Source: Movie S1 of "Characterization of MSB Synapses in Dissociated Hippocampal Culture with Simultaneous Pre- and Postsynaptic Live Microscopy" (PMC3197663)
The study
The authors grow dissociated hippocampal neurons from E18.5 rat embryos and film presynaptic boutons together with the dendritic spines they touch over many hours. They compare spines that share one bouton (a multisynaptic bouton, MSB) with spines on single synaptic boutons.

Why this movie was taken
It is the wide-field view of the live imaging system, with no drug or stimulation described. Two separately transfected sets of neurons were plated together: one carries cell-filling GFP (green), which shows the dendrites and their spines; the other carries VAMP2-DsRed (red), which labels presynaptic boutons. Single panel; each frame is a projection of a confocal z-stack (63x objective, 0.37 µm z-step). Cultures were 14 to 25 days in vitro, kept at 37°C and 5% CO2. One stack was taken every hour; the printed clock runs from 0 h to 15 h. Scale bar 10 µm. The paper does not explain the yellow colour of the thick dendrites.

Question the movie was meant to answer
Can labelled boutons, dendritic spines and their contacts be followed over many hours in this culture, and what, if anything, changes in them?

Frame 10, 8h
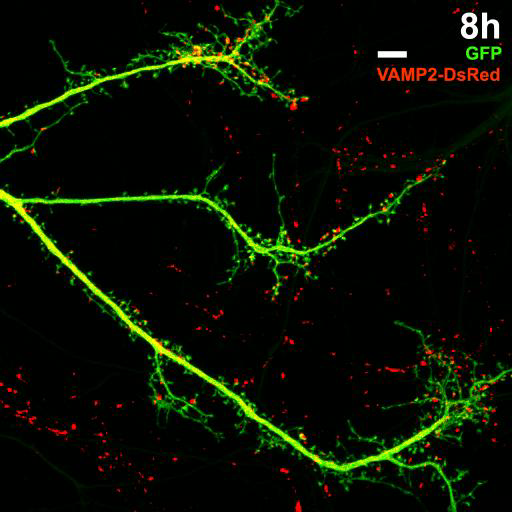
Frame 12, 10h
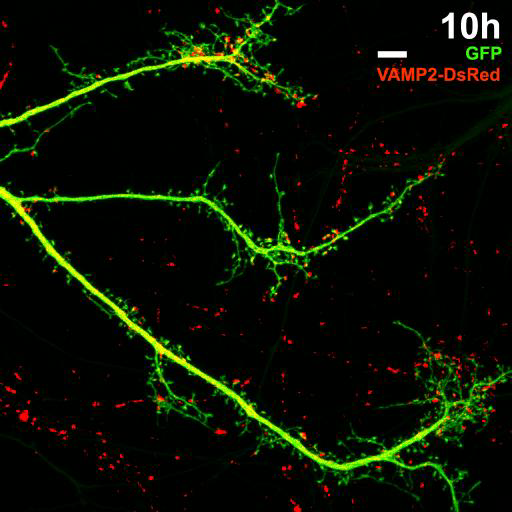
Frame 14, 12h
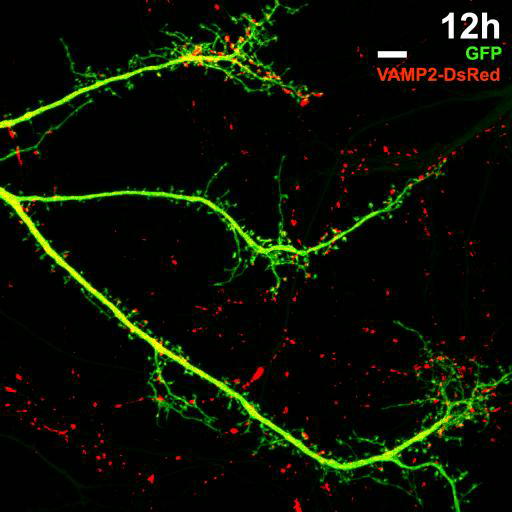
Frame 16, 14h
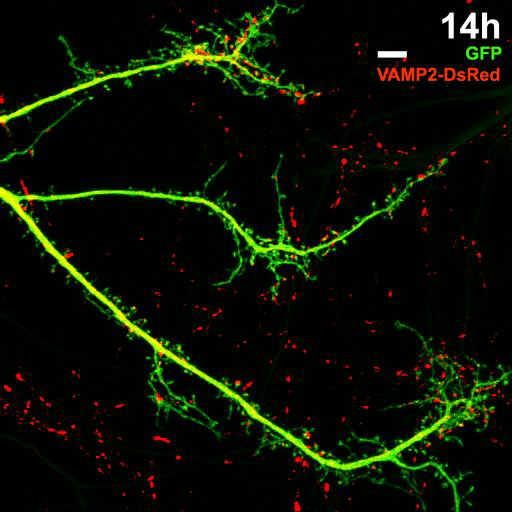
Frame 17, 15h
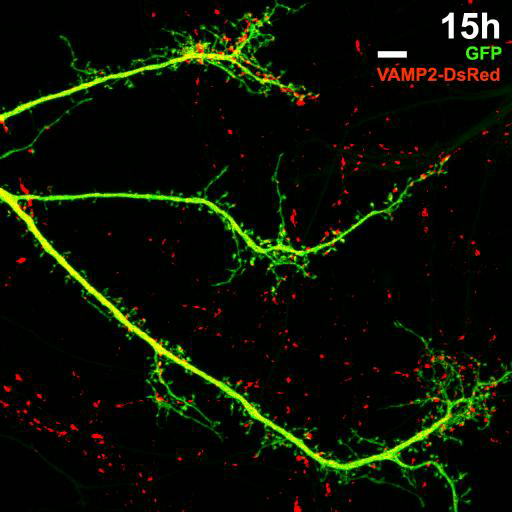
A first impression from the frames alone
An elongated VAMP2 body appears to advance and slow over five hours, then stays where it meets the dendritic fork. Seen: streaks lie successively above the upper shaft (10 h), below it (11 h), across the thin process (12 h), just above the fork (13 h) and across the base of the middle dendrite (14-15 h). Rough contact-sheet estimates of the steps are nearly 20 µm, then about 10, 10 and 4 µm, with almost no shift of the upper part in the last hour. Known: uninterrupted vesicle transport would cover these distances in seconds to minutes. Inference: this could be a VAMP2-rich growth cone slowing at a target, or a large vesicle pool that pauses repeatedly. Trailing streaks at 13-15 h fit either following packets in a new axon or successive pools in an existing one. If it is one object, its slowing near dendrites could be a rarely filmed target-encounter event.

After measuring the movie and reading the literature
Synapse-vesicle clusters appear in order along one line
In one film, bright clusters carrying a synaptic-vesicle marker appear further and further along a previously unmarked line until one settles beside a dendrite fork; at one step the old cluster is apparently still in place when the next appears ahead, so it is probably a train of clusters and not one body gliding and braking.

This is one event in one movie. No axon is filled and frames are hourly, so growth, object identity and synapse formation could not be tested.

VAMP2-DsRed marks synaptic vesicles and their transport packets. The first reader saw an elongated body travel down the left edge of the field from 10 h to 15 h, slow, and stay at a dendrite fork.

The succession is there. Dendrites shift by 3 pixels at most, while the leading red tip steps 17.3, 9.8, 9.7 and 4.6 µm. The areas just above the fork were at background until the streaks arrived, and a dark control area stayed empty.

A single travelling body is doubtful. In 3 of 5 hourly intervals the previous leading body stays in place, and in 2 of those a separate body appears ahead; in the other 2 of 5 its site empties, as movement would give. The key interval is 11-12 h: the body below the upper dendrite keeps its size, tilt and brightness (5941 and 5958 units) while an equally bright streak lies 8.7 µm ahead. A fainter follower could have taken its place, but it would have had to triple in brightness. I put several bodies at 0.7. The step lengths then mix objects, and smooth braking cannot be read from them.

The fork cluster is in place by 13 h and holds to 15 h. Red then appears across the dendrite and, at 15 h, beyond it. One cluster stays; the edge does not clearly stop.

Route clusters are short-lived: 4 of 14 detections last an hour, against 160 of 197 in equally sparse areas. For large late objects the contrast is not significant (3 of 8 against 6 of 7), detections are not independent, and the route was chosen afterwards. A random-route test gave no support: the real route failed its strict rule because of an older bouton near the fork, and 94 of 12,907 near-empty placements passed.

Packets in an existing dim axon and a new axon carrying clusters remain about equally likely. Target-induced slowing is untested. The other two movies cannot test it.

No figure of the paper shows the event; the nearest remark is that bouton label is sometimes absent through vesicle turnover. The nearest paper opened shows VAMP2-bearing vesicles moving in bursts and pausing at shared sites; another shows hour-to-hour lability at contacts. What is left as new is this single instance.

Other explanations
1. A single growth cone that advances and slows (about 0.18). For: forward edge over an unmarked route, 5-17 µm/h, plausible for an axon (established knowledge); old site empties in 2 of 5 intervals. Against: body unchanged in place at 12 h beside the new streak, unless it shed a cluster or a follower replaced it.
2. A single vesicle pool that moves and pauses, with unrelated pools around (about 0.1). For: similar size and length. Against: the same 11-12 h coexistence.
3. Drift, focus or display artefact (about 0.02). Against: small drift, empty control area. For: red area rises field-wide from 1624 to 3279 px, so dim objects could cross the display threshold; this would not explain sites that empty again.
4. Slowing caused by the dendritic target, or synapse formation: untested. One event, no postsynaptic marker; red lies beyond the fork at 15 h.
Large transient clusters also occur elsewhere: (255,372) swells at 12 h only (red sum 24511 against 3472-5233 in other hours from 9 to 15 h).

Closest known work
Nearest opened: PMC3103415 (keyword passages): VAMP2-bearing transport vesicles move in both directions, in bursts, and pause at shared axonal sites preferred for synapse formation. Same stop-go behaviour of synaptic-vesicle packets; differs in that pauses there were defined from 10 s upward, not sampled hourly.
PMC4049477 (keyword passages): synaptophysin-GFP up to 25 h after contact with neuroligin-1 cells; levels rise and fall hour to hour and proteins are trapped at contact sites. Differs in cortical axons (7-10 DIV) and artificial target.
PMC6971973 (keyword passages): vesicle-protein aggregates of 0.2-2 µm in young hippocampal axons; streaks here are about 5-8 µm by light microscopy.
Abstract only: PMC2908741 (vesicle superpool), PMC4529215 (axons slow and growth cones pause under Wnt). Sabo & McAllister 2003 seen only as a citation; PMC6577731 unavailable.
Left as new: only this instance, large clusters appearing in order along an unmarked route over five hours.

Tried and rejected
Kymograph: a forward order, plus the 11 h body persisting at 12 h. Search for a faint axon at 6x gain: none seen, but without a positive control for dim DsRed this absence does not count. New large bodies: after 8 h, 5 of 8 lie on the route and one below it, so 2 of 8 are unrelated. Random-route test: inconclusive, the real route failed its strict rule. Growth-cone-only reading narrowed, not excluded.

